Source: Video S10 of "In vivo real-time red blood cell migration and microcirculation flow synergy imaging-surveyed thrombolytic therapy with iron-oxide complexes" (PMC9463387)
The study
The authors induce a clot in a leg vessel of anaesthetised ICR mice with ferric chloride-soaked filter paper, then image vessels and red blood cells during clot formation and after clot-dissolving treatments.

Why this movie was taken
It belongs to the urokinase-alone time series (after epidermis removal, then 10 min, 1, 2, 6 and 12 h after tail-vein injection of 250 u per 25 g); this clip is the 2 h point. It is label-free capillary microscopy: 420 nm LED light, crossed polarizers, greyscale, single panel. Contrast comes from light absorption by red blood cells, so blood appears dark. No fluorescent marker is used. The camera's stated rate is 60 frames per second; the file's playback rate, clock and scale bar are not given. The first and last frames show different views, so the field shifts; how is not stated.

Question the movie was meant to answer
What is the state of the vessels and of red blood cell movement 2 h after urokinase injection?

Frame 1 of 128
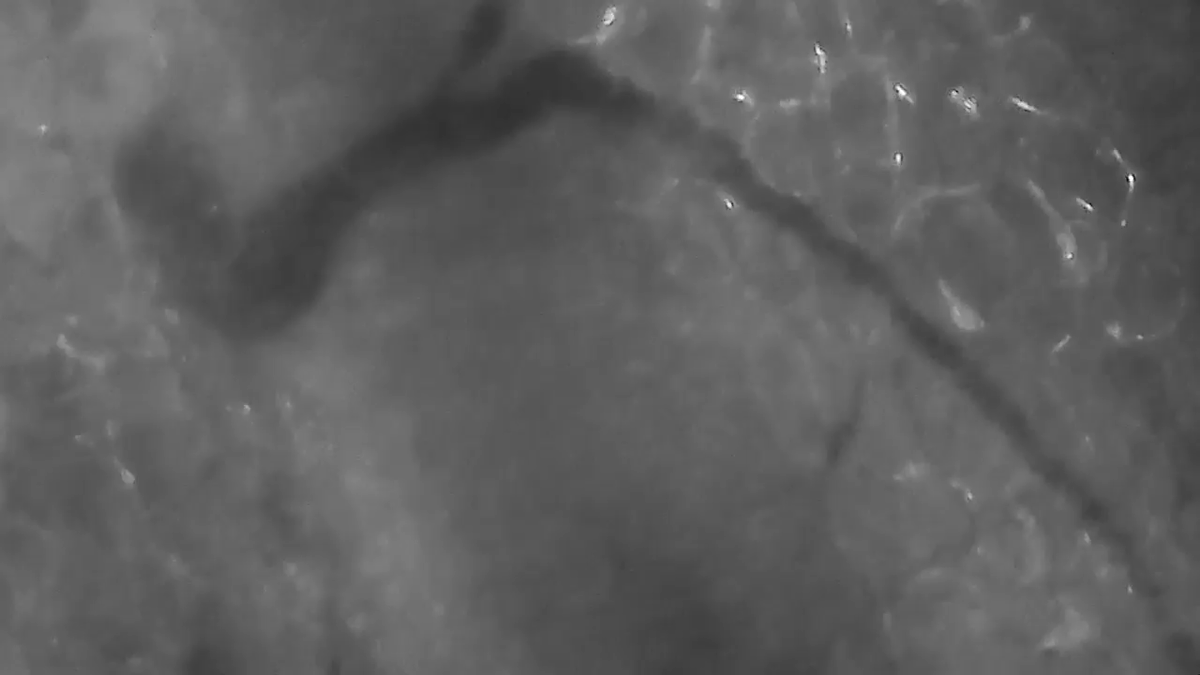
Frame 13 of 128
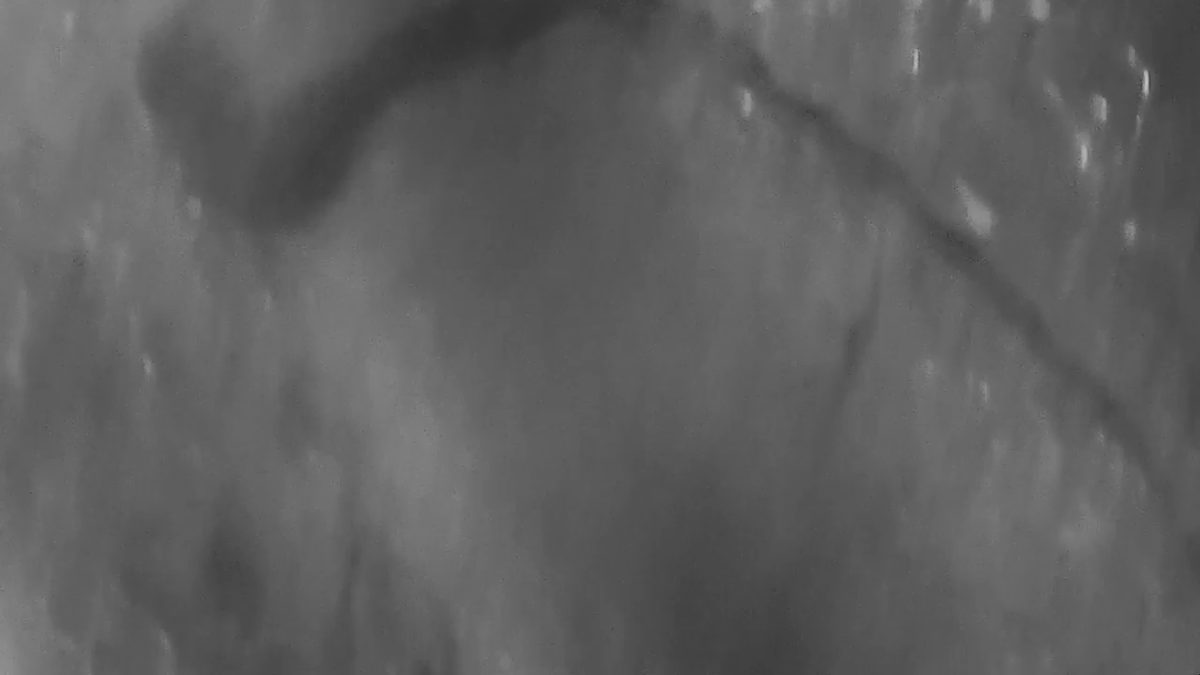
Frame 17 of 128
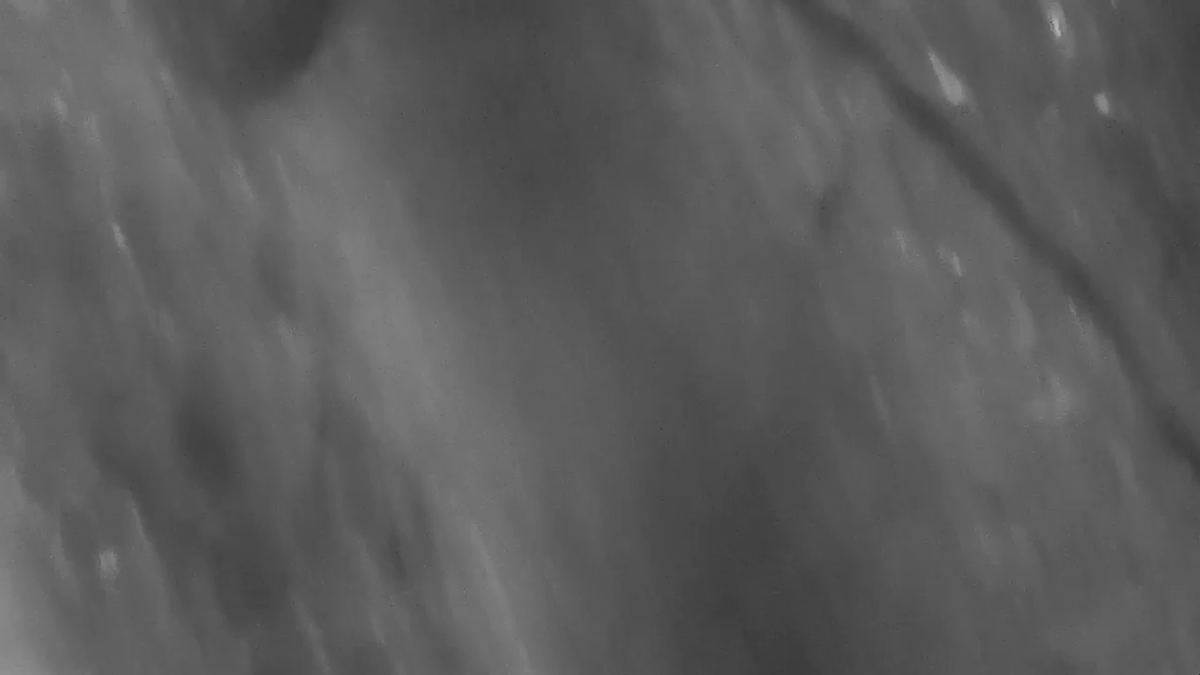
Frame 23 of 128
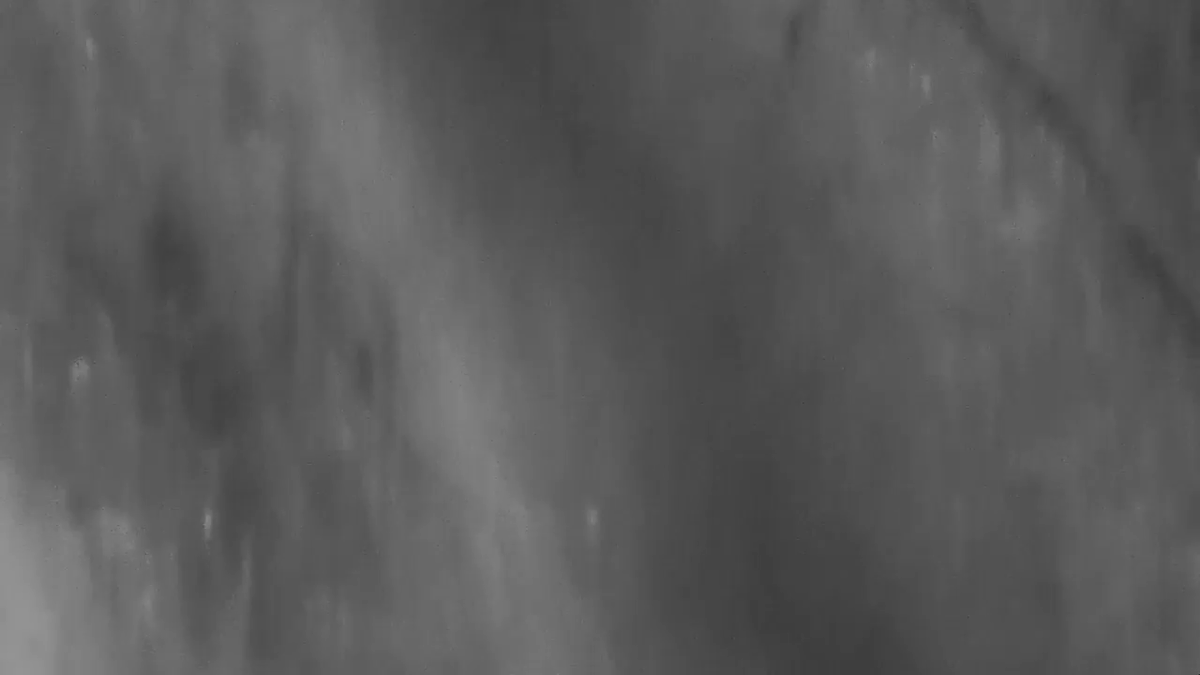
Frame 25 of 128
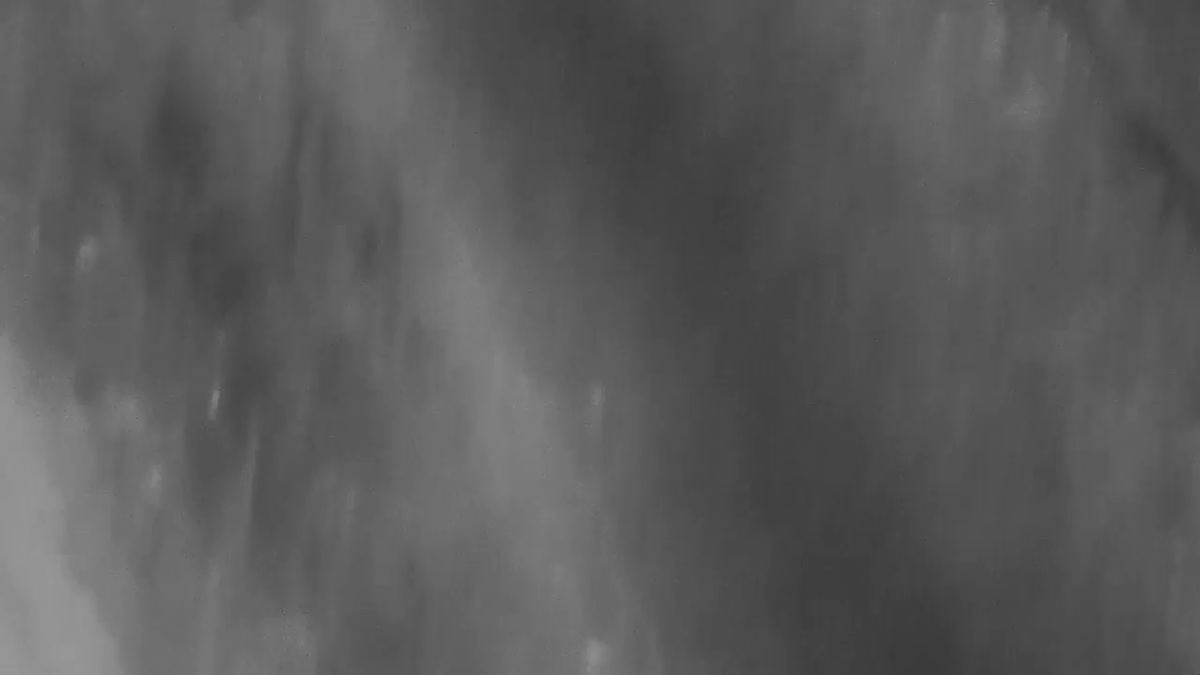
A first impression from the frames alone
Asymmetric pale gap: the column fades on the side toward the wide vessel and restarts as a blunt, very dark end on the far side. Seen: the near column tapers almost to tissue level. The far column starts abruptly with a club-shaped end that keeps its place beside the bright patch through large displacements and when blur falls (about frame 29). A simple dip in depth should fade both sides, whereas this gap has one soft and one sharp end. Inference: red cells may be packed against one face of a pale platelet- or fibrin-rich plug that urokinase left behind, or the far end may emerge from under an opaque strand. The earlier notes report what appears to be the same gap in the 1 h clip, so it is probably a stable structure. No pre-injury view is available here, so its cause is open.

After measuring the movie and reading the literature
A fixed pale gap in a small vessel
At one site, a small blood vessel beside the clotted mouse leg vessel shows the same pale break in the two recordings that contain that site, 1 and 2 hours after urokinase, so the break is real and stays in place, but these clips cannot tell a plug from tissue lying over the vessel or a dip in depth.

What could not be tested comes first: there is no refocusing, dye, label, usable flow signal or pre-injury view of this site. The finding is one gap at one site, seen in both recordings that contain it.

In the 2 h clip, the dark blood column of a narrow limb fades over about 90 px to near tissue level, then restarts across an edge 12 px wide. The break moves with the tissue, and its blunt end is still club-shaped in later frames. The first reader saw something real.

Several measurements count against the first reader's argument. The far column looks darker mainly because its surroundings are darker; relative to its flanks it is no denser than the near column at either time. At 2 h, one step on the fading side is steeper than the blunt edge, and similar slopes occur along other vessels, one of them before injury. So neither extra packing nor edge sharpness identifies a plug.

The 1 h clip shows the same tissue rotated by about 30 degrees, a result reached by registration and separately by template search. The blunt end falls within about 3 px of its 2 h position. The near column's beads agree with r 0.84, above all 128 control windows (maximum 0.78), though those windows overlap and the margin is small. A compression or blur artefact is therefore unlikely, and a freely moving gap would not be expected to keep this place. The template search found the site in neither the pre-injury clip nor the 10 min, 6 h and 12 h clips.

Two explanations remain close. Tissue over the vessel, or a dip in depth, would leave a permanent gap; bright strands beside the limb and a gradual pale stretch in another vessel before injury favour it, but a test for an overlying edge was inconclusive. A stopped red-cell column with a plug, white cell or plasma segment would also stay in place. I give these about 50% and 40%. A role for urokinase is unsupported.

The source paper's text, supplement and Figs 3-5 do not report or mark this gap. The nearest opened paper describes moving pale gaps at 420 nm as signs of white cells; lasting stalls after t-PA are known in brain. What is left is one fixed gap of unknown cause. A focus series with plasma dye and platelet, fibrin and white-cell labels, starting before injury, would decide.

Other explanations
(1) A motionless broken red-cell column with a pale segment (platelet/fibrin, lodged white cell or trapped plasma). About 40% together. FOR: blunt full-width end; fixed position and, modestly, fixed beads; pale gaps with red cells gathered upstream of white cells are established for blue-light imaging. AGAINST: no extra density in the far column; flow and flow direction untestable; no pre-injury view. Nothing separates its sub-types, and urokinase residue is only one subset.
(2) Constricted or collapsed segment. About 8%. FOR: faint column 18 px wide at one point in the gap at 2 h, against 25-35 px typical. AGAINST: 29 px nearer the blunt end at 2 h, 33 px there at 1 h.
(3) Compression, motion blur or passing focus error. About 2%. AGAINST: moves with tissue and recurs in a separate recording rotated about 30 degrees.

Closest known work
NEAREST, opened passages: PMC5871877. Pale absorption gaps in red-cell columns at 420 nm mark passing white cells, and cited work describes red cells gathering upstream and a depleted zone downstream. Same: contrast and form of gap. Differs: those gaps move, in human nailfold; this one keeps its place in 2 recordings an hour apart in injured mouse leg.
PMC13334891, opened passages: review of brain capillary stalls, including capillaries still stalled after t-PA, mainly by neutrophils. Same: possible lasting obstruction after a clot-dissolving drug. Differs: brain, with flow measured.
Abstracts only, not opened: PMC7763965 (nailfold white-cell gaps), PMC10495839 (stall detection), PMC4116643 (ferric chloride model).
LEFT AS NEW: only this one fixed, asymmetric gap; its cause is unknown.

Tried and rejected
Flow kymograph: not usable, because of repeated frames. Overlying-edge test: inconclusive after recentring an off-centre 1 h path. Extra-packing test: no excess. Edge sharpness as a distinguishing sign: not supported at 2 h. Site search at other time points (with earlier contact sheets): not found, while the positive controls were. Bead-match control: passed, narrowly. A check's edge search and a check's comparison looked within set windows, but the ends are also visible by eye.

